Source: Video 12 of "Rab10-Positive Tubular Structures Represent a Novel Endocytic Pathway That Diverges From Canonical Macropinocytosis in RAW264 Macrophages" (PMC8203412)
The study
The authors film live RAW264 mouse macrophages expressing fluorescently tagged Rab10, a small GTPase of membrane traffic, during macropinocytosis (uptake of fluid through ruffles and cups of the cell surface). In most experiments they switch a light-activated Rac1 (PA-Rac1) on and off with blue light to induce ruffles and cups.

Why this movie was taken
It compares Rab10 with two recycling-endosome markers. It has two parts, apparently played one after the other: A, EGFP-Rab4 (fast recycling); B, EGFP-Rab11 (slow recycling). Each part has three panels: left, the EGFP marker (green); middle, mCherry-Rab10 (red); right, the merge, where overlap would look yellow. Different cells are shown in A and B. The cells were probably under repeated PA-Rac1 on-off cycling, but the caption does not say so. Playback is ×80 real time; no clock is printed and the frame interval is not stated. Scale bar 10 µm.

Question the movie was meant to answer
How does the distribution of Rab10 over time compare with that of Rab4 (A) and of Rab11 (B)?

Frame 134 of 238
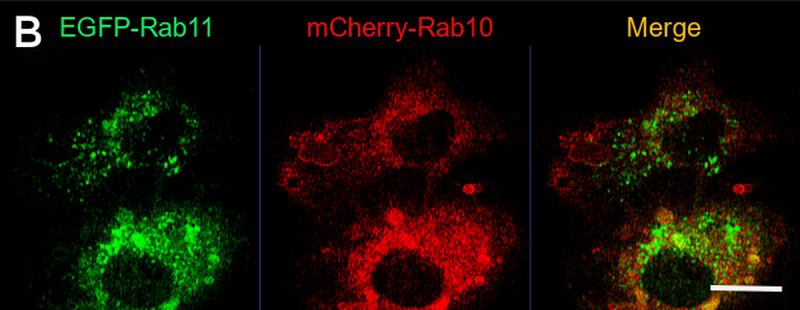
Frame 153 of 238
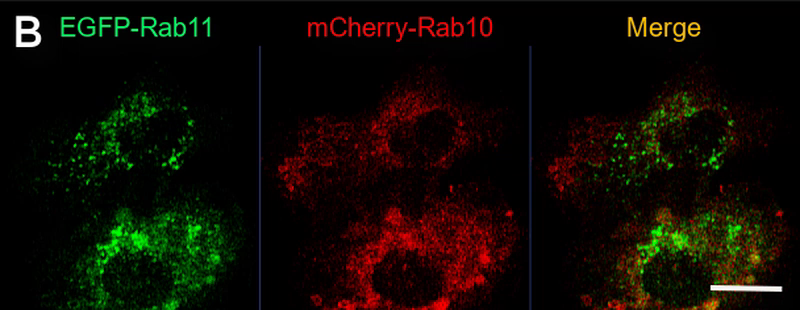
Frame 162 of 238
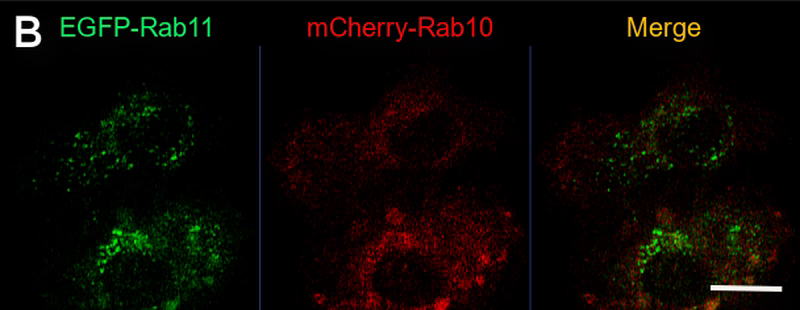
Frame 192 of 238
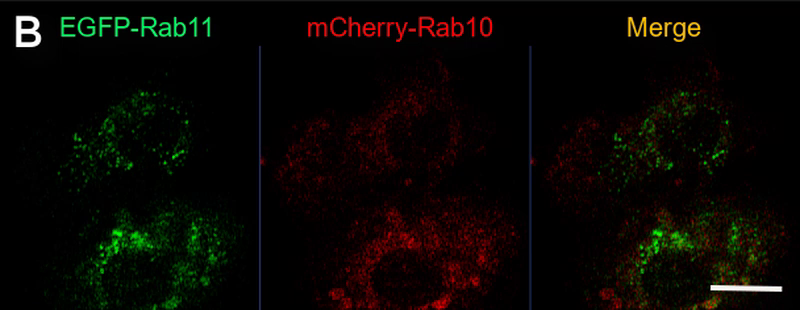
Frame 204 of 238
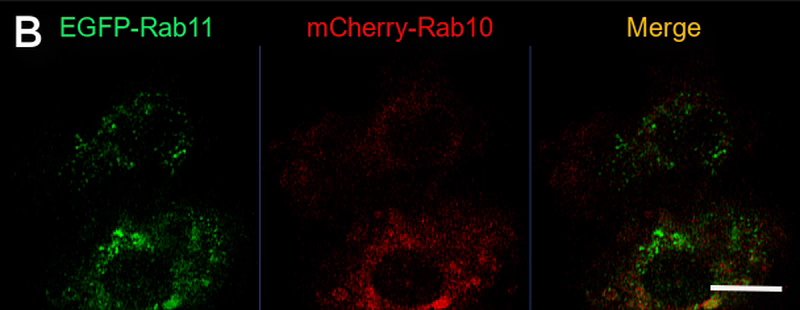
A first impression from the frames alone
The large Rab10 compartments look filled with grainy Rab10, unlike the empty Rab4 vacuoles, suggesting shallow cups or folded sheets seen face-on. Seen: at frames 134-136 and 224 grainy Rab10 signal lies inside the outlines. At frame 231 the oval's rim is lost while a grainy filled patch remains in the same place. In part A, Rab4-ringed vacuoles appear as dark holes in the Rab10 signal. Established: a sealed, fluid-filled macropinosome should exclude a cytosolic or membrane-attached Rab from its lumen. Inference: these structures may be shallow, open cups or flattened ruffle sheets whose floor lies in the optical section, so losing the rim could be flattening rather than Rab10 release from a sealed vesicle. Cytosol above or below the structure is the main alternative.

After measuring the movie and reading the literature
Rab10 pockets look filled; some turn to patches
One Rab10-coated surface pocket in this movie, and one in another, changed from a ring to a filled patch before vanishing, which fits a thin pocket flattening but was not tested in depth; the paper already shows that such pockets are open cups.

In these macrophages, Rab10 coats large pockets at the cell margin. The first reader saw grainy Rab10 inside two of them and suggested shallow, open cups seen face-on. The tests that would settle this (depth stacks, membrane dye, dextran washout) do not exist for these cells. One of the two pockets holds up.

The oval pocket (213-236) does. While its ring is clear, its interior is already 1.6-1.7 times the neighbouring cytosol. Between frames 222 and 228 the rim falls from 80 to 52 and the interior rises from 52 to 89, with the mean over the outline nearly unchanged. The change lies in the top 2.5% of 500 placements elsewhere, though the largest of those was slightly bigger. Signal above cytosol falls 12% over this step and is gone by 236. A blur proxy stays steady.

The large pocket (129-136) does not. Its interior is no brighter than cytosol, and blur is higher. The Rab4 comparison is also imperfect: both vacuoles measured are dark for Rab10, but so is a Rab10 ring in the same cell.

Across all movies, interiors exceed the local reference in 8 of 10 hand-picked Rab10 compartments, some of them small enough for blur to matter. A ring-to-patch switch before loss was seen in two: the oval, and a Movie 3 pocket beside a phase-bright vacuole that stays dark. It is not general. The large Movie 11 ring vanishes with no patch seen, and a Movie 14 pocket looks filled and later ring-like again, as a focus change could produce.

For the oval, the likeliest explanation is a thin pocket whose membranes come together in the optical section (about 55%). The pocket moving in depth is the main rival (about 30%). Flattening is inferred, not seen. Interior signal would show thinness, not openness, because a flat sealed sac would look alike.

Openness is already the paper's conclusion: externally added FM4-64 labels Rab10 structures but not phase-bright macropinosomes (Fig. 3), and the cups collapse and shrink into tubules. Fig. 7C-D shows this experiment and Fig. 7F a filled compartment without comment. Light-sheet work reports related collapse of unsealed structures when PI3K is blocked. What remains unreported in the passages read is a small, untested detail: a brief ring-to-patch stage in two pockets.

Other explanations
1. Local focus or axial movement: the section passes from the equator to the cap of an unchanged pocket. About 30% for the oval. For: the reversible filled look in Movie 14; Rab11 rim falls 17 -> 9 while its interior rises 4 -> 8-10 (222-230), as either flattening or a shift would give. Against: steady nucleus/cytosol proxy, which does not exclude movement of the pocket alone.

2. Cytosol or out-of-focus light. Preferred for the large compartment (about 65%): interior at most cytosol in the cited frames, blur proxy higher. For the oval about 5-10%: up to 2.6x cytosol and rim loss; Rab11 inside does rise, but only to about 10 against 30 in cytosol.

3. Rab10 release from a sealed vesicle. Does not predict the interior gain at 222-228. The later loss (230-236) could be release, shrinkage or tubules.

4. Folded ruffle, or many small tubules or vesicles inside the outline. Small rings abut the oval at 217-224; not separable from a floor at this resolution.

5. Rab10 in the lumen: unlikely for a cytosol-facing GTPase (established knowledge).

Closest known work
Nearest: PMC8203412, the source paper (opened). Same structures; unclosed cups by FM4-64 and collapse into tubules. Left over: interior signal and a brief ring-to-patch stage, 2 events, mechanism untested.

PMC8355319 (opened at passages): lattice light-sheet; under LY294002, apparently closed, even spherical, macrophage structures collapse back into the cell surface. Differs: drug-treated, no Rab10, 3D membrane probe.

PMC8042924 (not opened; abstract opening): PA-Rac1 makes lamellar ruffles.

PMC2726762 (not opened): Rab21 on macropinosomes in RAW264; a different Rab and structure.

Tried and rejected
- Large compartment as a filled cup: interior/cytosol at most 0.94 at 127-141.
- Extra cytosol as the cause of the oval patch: Rab11 inside rises 4 -> 10 against 30 in cytosol.
- Global focus shift at the oval: blur proxy stable; local movement not excluded.
- Part A versus B as a clean control: different cells, scale and thickness, and a part-A Rab10 ring is dark.
- Ring-to-patch as a general rule: rejected by Movie 11 and Movie 14.
- Raw Movie 3 green values: contaminated by the phase overlay, so red was subtracted.
- Movie 11 small-ring value at frame 72: the ellipse was not on a ring; discarded.

